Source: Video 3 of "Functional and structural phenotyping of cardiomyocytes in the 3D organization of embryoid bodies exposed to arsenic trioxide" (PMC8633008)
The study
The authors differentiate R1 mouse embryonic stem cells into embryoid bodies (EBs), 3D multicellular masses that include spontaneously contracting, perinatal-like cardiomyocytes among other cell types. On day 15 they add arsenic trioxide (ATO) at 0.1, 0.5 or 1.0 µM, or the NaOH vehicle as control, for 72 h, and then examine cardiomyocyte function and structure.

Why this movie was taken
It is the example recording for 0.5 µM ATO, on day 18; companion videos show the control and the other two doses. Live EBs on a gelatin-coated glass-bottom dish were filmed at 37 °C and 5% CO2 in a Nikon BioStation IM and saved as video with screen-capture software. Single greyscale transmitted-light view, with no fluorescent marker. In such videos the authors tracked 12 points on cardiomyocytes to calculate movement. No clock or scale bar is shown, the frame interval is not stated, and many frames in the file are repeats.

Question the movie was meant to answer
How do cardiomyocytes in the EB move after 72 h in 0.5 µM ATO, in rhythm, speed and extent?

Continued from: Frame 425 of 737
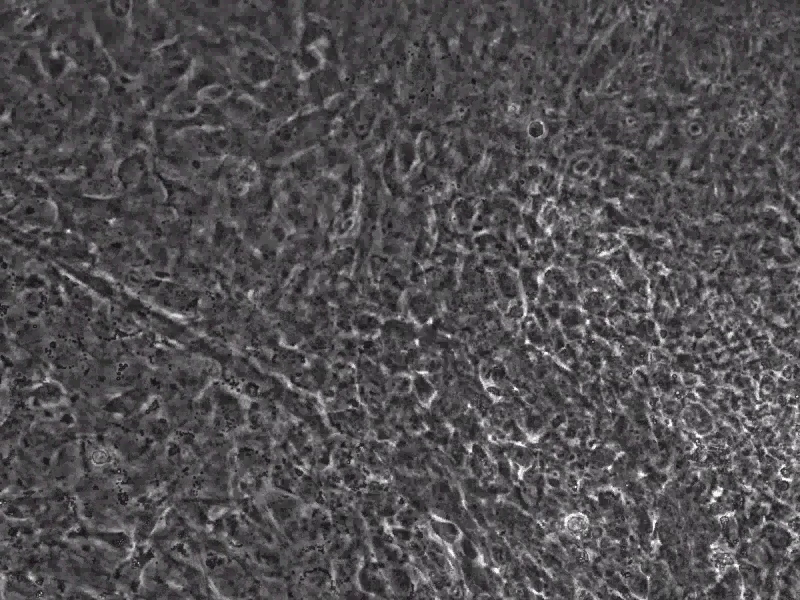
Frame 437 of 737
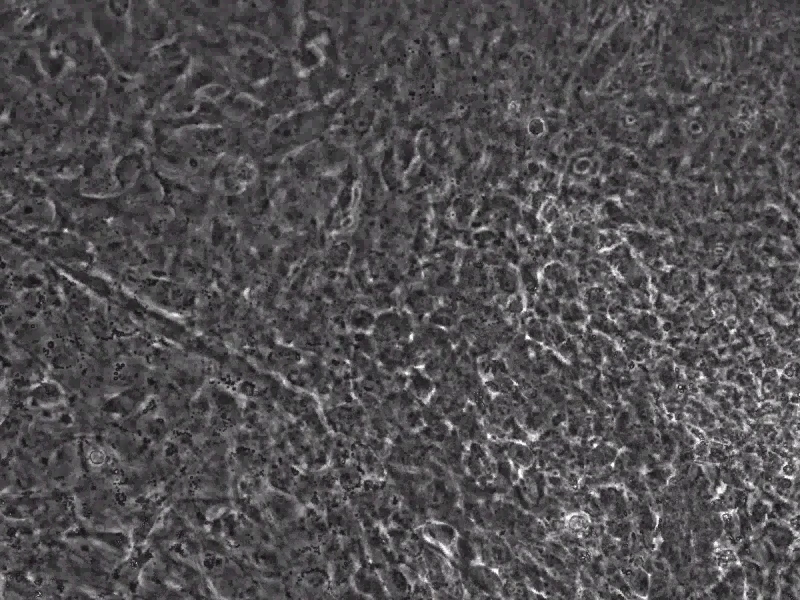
The cardiomyocytes beat again 10 frames after the pull at 425, keeping the spacing of the earlier run. Tension is already falling at 427, when the large marginal cell is partly rebroadened, and the tissue is close to slack from 429 to 433. By 435 the cell is narrow and slanted again, with the borders above it distorted; at 437 it has broadened once more.

The whole visible pull at 435 fits between slack views only four frames apart, so calcium rise, shortening and most of the relaxation are brief in frame terms. A beat this short can be caught partway, as at 415, or missed altogether where the recording holds repeated frames. With pulls at 373, 385, 395, 405, 415, 425 and 435, one unbroken run is the natural reading, and the wider gaps before it are better explained by missed beats than by rests.

The pull at 435 matches that at 425, with no loss of extent after 0.5 µM arsenic.

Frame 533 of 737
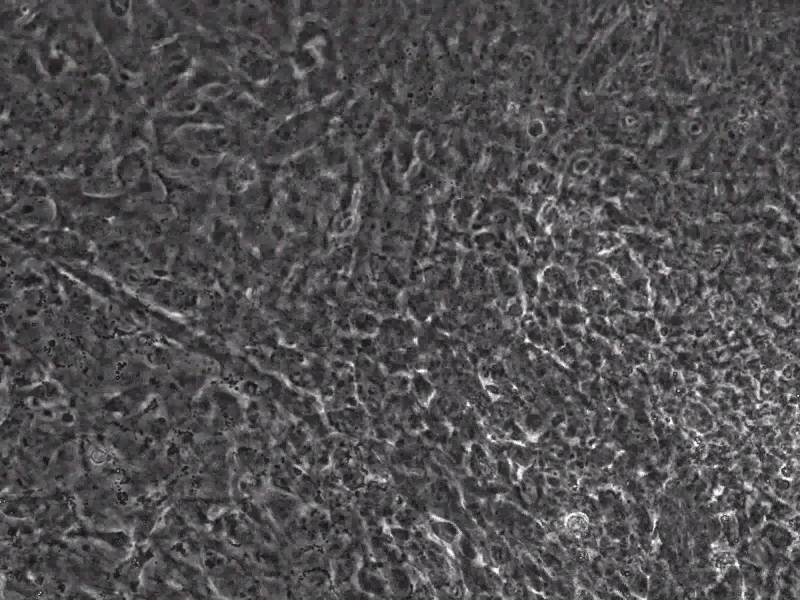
The cardiomyocytes keep contracting and relaxing across this longer stretch, with no sign of stopping or locking into contracture. The crowded tissue is partly pulled at frame 445, more fully at 455, 469, 485 to 487 and 501, and slightly displaced at 517. Between these it returns near its resting arrangement, and at 533, after slack views from 525 to 531, it is again partly deformed: the large marginal cell is somewhat narrower and the dark cell near the strand slightly pinched, a beat caught partway rather than a weaker one.

The slight pull at 517 is followed by a strong outward shift of the strand's outer end from 519 to 523, so it probably marks a real beat of which most was missed.

Visible pulls lie about 10 to 17 frames apart. The wider gaps include repeated frames or small outgrowth shifts, as at 475, 491 and 507, that hint at further beats, so no rest is established. The return to nearly the same resting shape argues against lasting tension building up, but assigns no effect to arsenic.

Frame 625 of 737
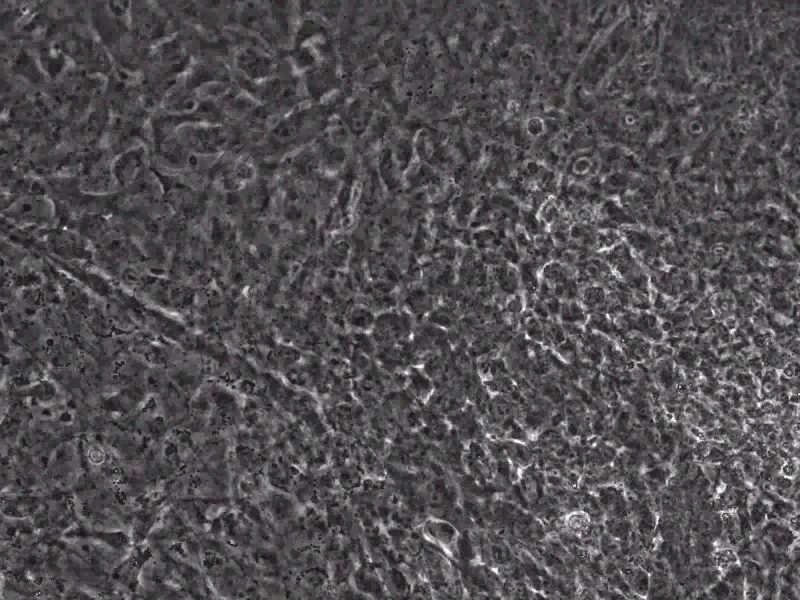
The cardiomyocytes beat repeatedly through this interval. The crowded tissue is pulled at frames 533 to 535, 549, 557 to 559 and 587, and less fully at 567, 579, 597, 607 and 615. It is slack from 537 to 547, so the deformations at 533 and 549 belong to separate beats and not to tension that lingered between them. The large marginal cell narrows and slants most at 587, when the deformation nearly matches the fullest earlier beats.

Most pulls lie 8 to 12 frames apart, the spacing seen throughout, and the one wider gap, 535 to 549, contains repeated frames. The small deformations probably catch beats partway through; because a nearly full pull at 587 falls among them, they need not mean weakening, though real beat-to-beat variation cannot be excluded.

The strand's outer end moves outward at 551 to 553, 591 and 617, and the outgrowth makes its pre-beat shift at 625. Full return to rest between pulls argues against contracture or slow calcium clearance after 0.5 µM arsenic.

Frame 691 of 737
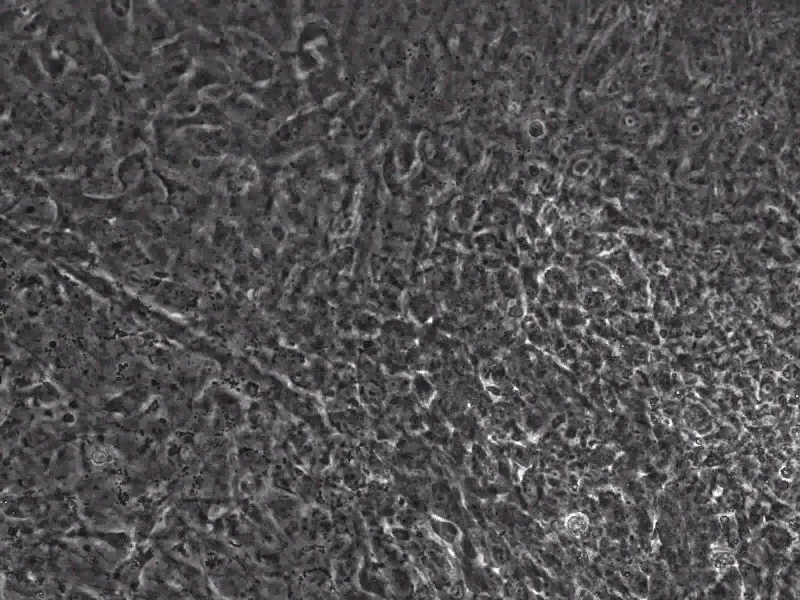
The cardiomyocytes contract again at frames 641 to 643, partly at 659 and fully at 691, when the large marginal cell is narrow and slanted, the dark cell near the strand is pinched, and borders are distorted into the thinner outgrowth. Between these pulls the crowded tissue lies in its resting arrangement.

Tissue beyond it moves more often than these three pulls suggest. The strand's outer end swings outward at 627 and again at 675, each time two frames after an outgrowth shift and with no crowded pull caught beside it. In earlier beats the crowded pull fell between those two movements, so beats near 626 and 674 were probably missed. Long runs of repeated frames, near 651 to 655, 667 to 671 and 683 to 687, could hide others. This is the stretch with fewest captured pulls, so a slower or less regular rhythm cannot be excluded, but a rest is not shown.

The rounded bodies above and on the strand side shift slightly inward while the one inside barely moves, again placing the main source in or near the crowded tissue. The pull at 691 is nearly as extensive as earlier ones, so excitability and shortening persist after 0.5 µM arsenic.

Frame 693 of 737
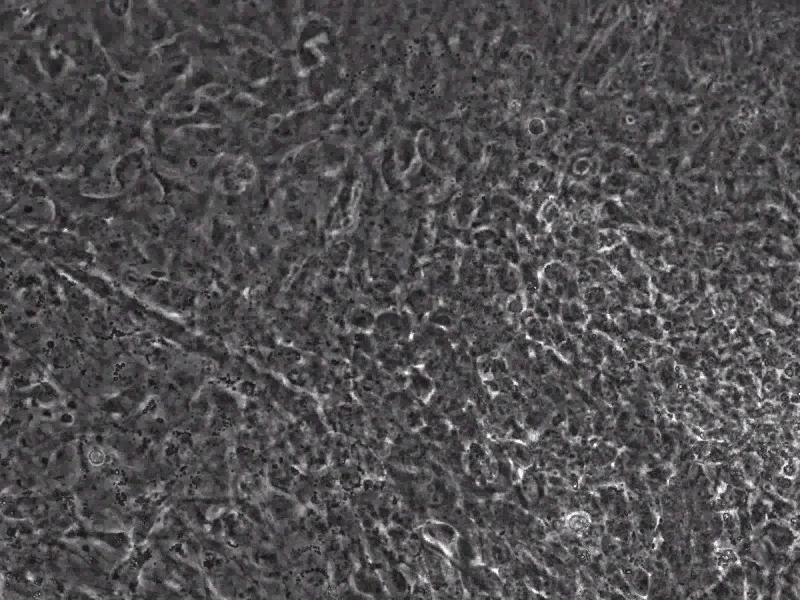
The cardiomyocytes release this contraction almost at once. Between frames 691 and 692 the large marginal cell broadens from its narrow, slanted shape, the dark cell near the strand reopens, and smeared borders in the crowded tissue sharpen into closed outlines; by 693 the tissue is near its familiar resting arrangement. The rounded body on the strand side moves slightly outward while the one inside barely shifts, as expected when an inward pull ends.

This repeats the abrupt release after 243, so calcium removal and elastic recoil probably still act as promptly late in the recording as they did earlier.

Repeated or skipped frames could exaggerate the abruptness, so no true relaxation speed follows. The nearly complete return gives no sign of contracture after 0.5 µM arsenic, but one release says nothing about rhythm.

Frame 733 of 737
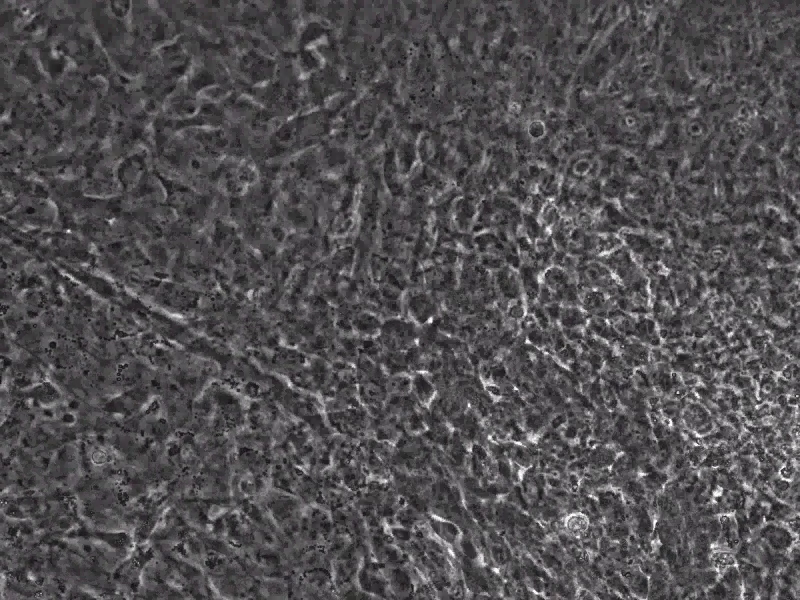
The cardiomyocytes keep beating and end this interval with a strong contraction. The crowded tissue is pulled at frame 707, slightly pulled at 723 to 725 and fully pulled at 733, when the large marginal cell is narrow and slanted, the dark cell near the strand is pinched, and elongated cells out in the thinner outgrowth are displaced. The rounded bodies above and on the strand side again shift inward while the one inside barely moves, so the same contractile source is probably acting.

Counting from 691, these pulls are 16, 16 and about 10 frames apart. Small outgrowth shifts at 697 and 713 fall inside the two wider gaps, where an additional short beat could have been missed, so a beat about every 8 to 10 frames remains plausible. Alternation between longer and shorter intervals cannot be excluded without every distinct image.

After 0.5 µM arsenic these cells still shorten within about a tenth of their fullest early extent. True frame timing and a matched control are needed to assign any change in rhythm or speed to the drug.

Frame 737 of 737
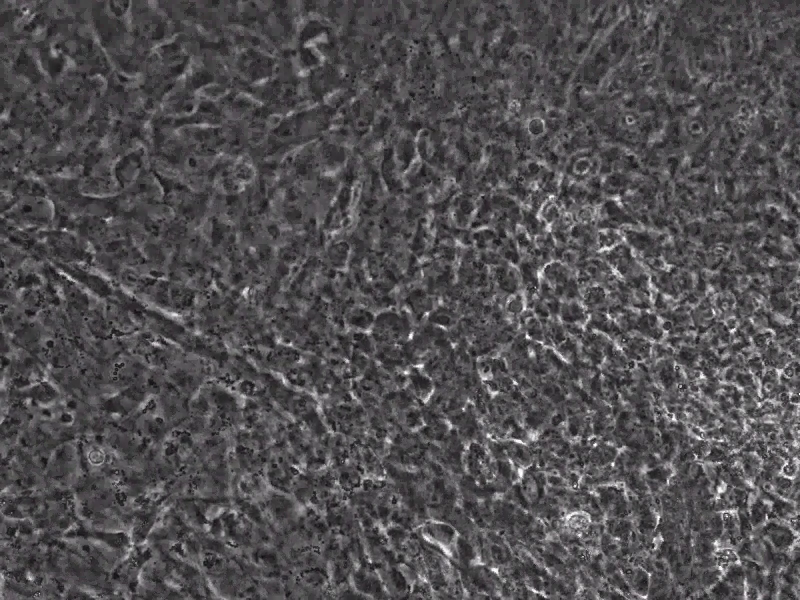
The cardiomyocytes release this last beat quickly and end the recording at rest. By frame 735 the large marginal cell has already broadened from its narrow, slanted shape and borders in the crowded tissue have sharpened into closed outlines; only slight settling follows to 737. Most of the tension therefore falls within two frames, as after the pulls at 243 and 691, which fits prompt calcium removal helped by recoil of stretched neighbours. The strand's outer end swings outward past its resting place at 735 and has nearly returned by 737, the late movement that followed many earlier beats.

Across the movie, these cells after 0.5 µM arsenic keep contracting and relaxing to nearly the same extent, without visible fatigue or contracture. Captured pulls are mostly 8 to 12 frames apart from beginning to end, and the wider gaps coincide with repeated frames or with movements elsewhere that betray a missed beat. No rest is established. True speed and any drug effect need the frame interval and a control with matched timing.

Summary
The embryoid body is a cohesive multilayered tissue in which beating cardiomyocytes pull on attached neighbours. In cardiomyocytes generally, pacemaker-like cells fire spontaneously, gap junctions spread excitation, and calcium drives shortening; pumping calcium away, with elastic recoil, restores length. The movie shows only the resulting movement.

The crowded tissue contracts from beginning to end. Pulls come at frames 7, 17, 27, 37, 45, 55, 67 and 77, continue through 125, 181, 191, 201, 217, 233 and 243, and form an unbroken run from 373 to 455 at 10 to 12 frames apart. Beating goes on through 469, 501, 535, 549, 559, 587 and 607. Captured pulls are fewest between 615 and 691, and the last come at 707, 723 and 733. In all, at least 56 pulls are visible. Each draws surrounding tissue toward the lower crowded area, and each is brief, with nearly complete release within two to four frames. The tissue ends at 737 close to its resting arrangement, with no contracture.

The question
The movie answers this partly. Cardiomyocytes exposed to 0.5 µM arsenic still beat and relax. Rhythm: most captured pulls are 8 to 12 frames apart, averaging about 10, early (7 to 77) and later (373 to 455). Wider gaps, about 14 to 33 frames, contain repeated frames or flanking movements that suggest missed beats, so neither rests nor arrhythmia is established. Extent: the fullest pulls at 27, 405 and 733 agree within about a tenth, and the most mobile cells move about 1% of the field's width. Smaller deformations, as at 415 or 723, were probably caught partway. Speed can be given only in frames: a whole pull fits within four (433 to 437). The companion control shows pulls about 14 frames apart and the 0.1 µM movie about 8 to 10, but these are other embryoid bodies with unstated timing, so no drug effect on rate follows.

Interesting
First, movement runs in an order. The thinner outgrowth shifts away slightly, the crowded tissue pulls in about two frames later, and then the strand's outer end swings outward past its resting place (43, 45, 47; 383, 385, 387). A second contractile group beyond the strand, reached by spreading excitation, would explain this; recoil might contribute. I am confident of the movement and moderately of the second source. Calcium imaging across the whole body would test it.

Second, the outer tissue reveals beats that the crowded tissue does not show. At 251 to 255, 625 to 627 and 673 to 675 the outgrowth and strand move in their usual order without a captured crowded pull. Missed images are the likelier cause, but local failure of excitation in the crowded tissue would look the same. I am moderately confident; time-stamped recording without repeated frames would decide.

Third, pulling reaches well beyond the crowded tissue, while a rounded body at the centre of convergence barely moves (compare 191 with 195). Neighbours may be stretched passively on every beat. I am confident of the movement, less so that those cells are passive. A cardiomyocyte reporter with displacement mapping, or blebbistatin, would test it.

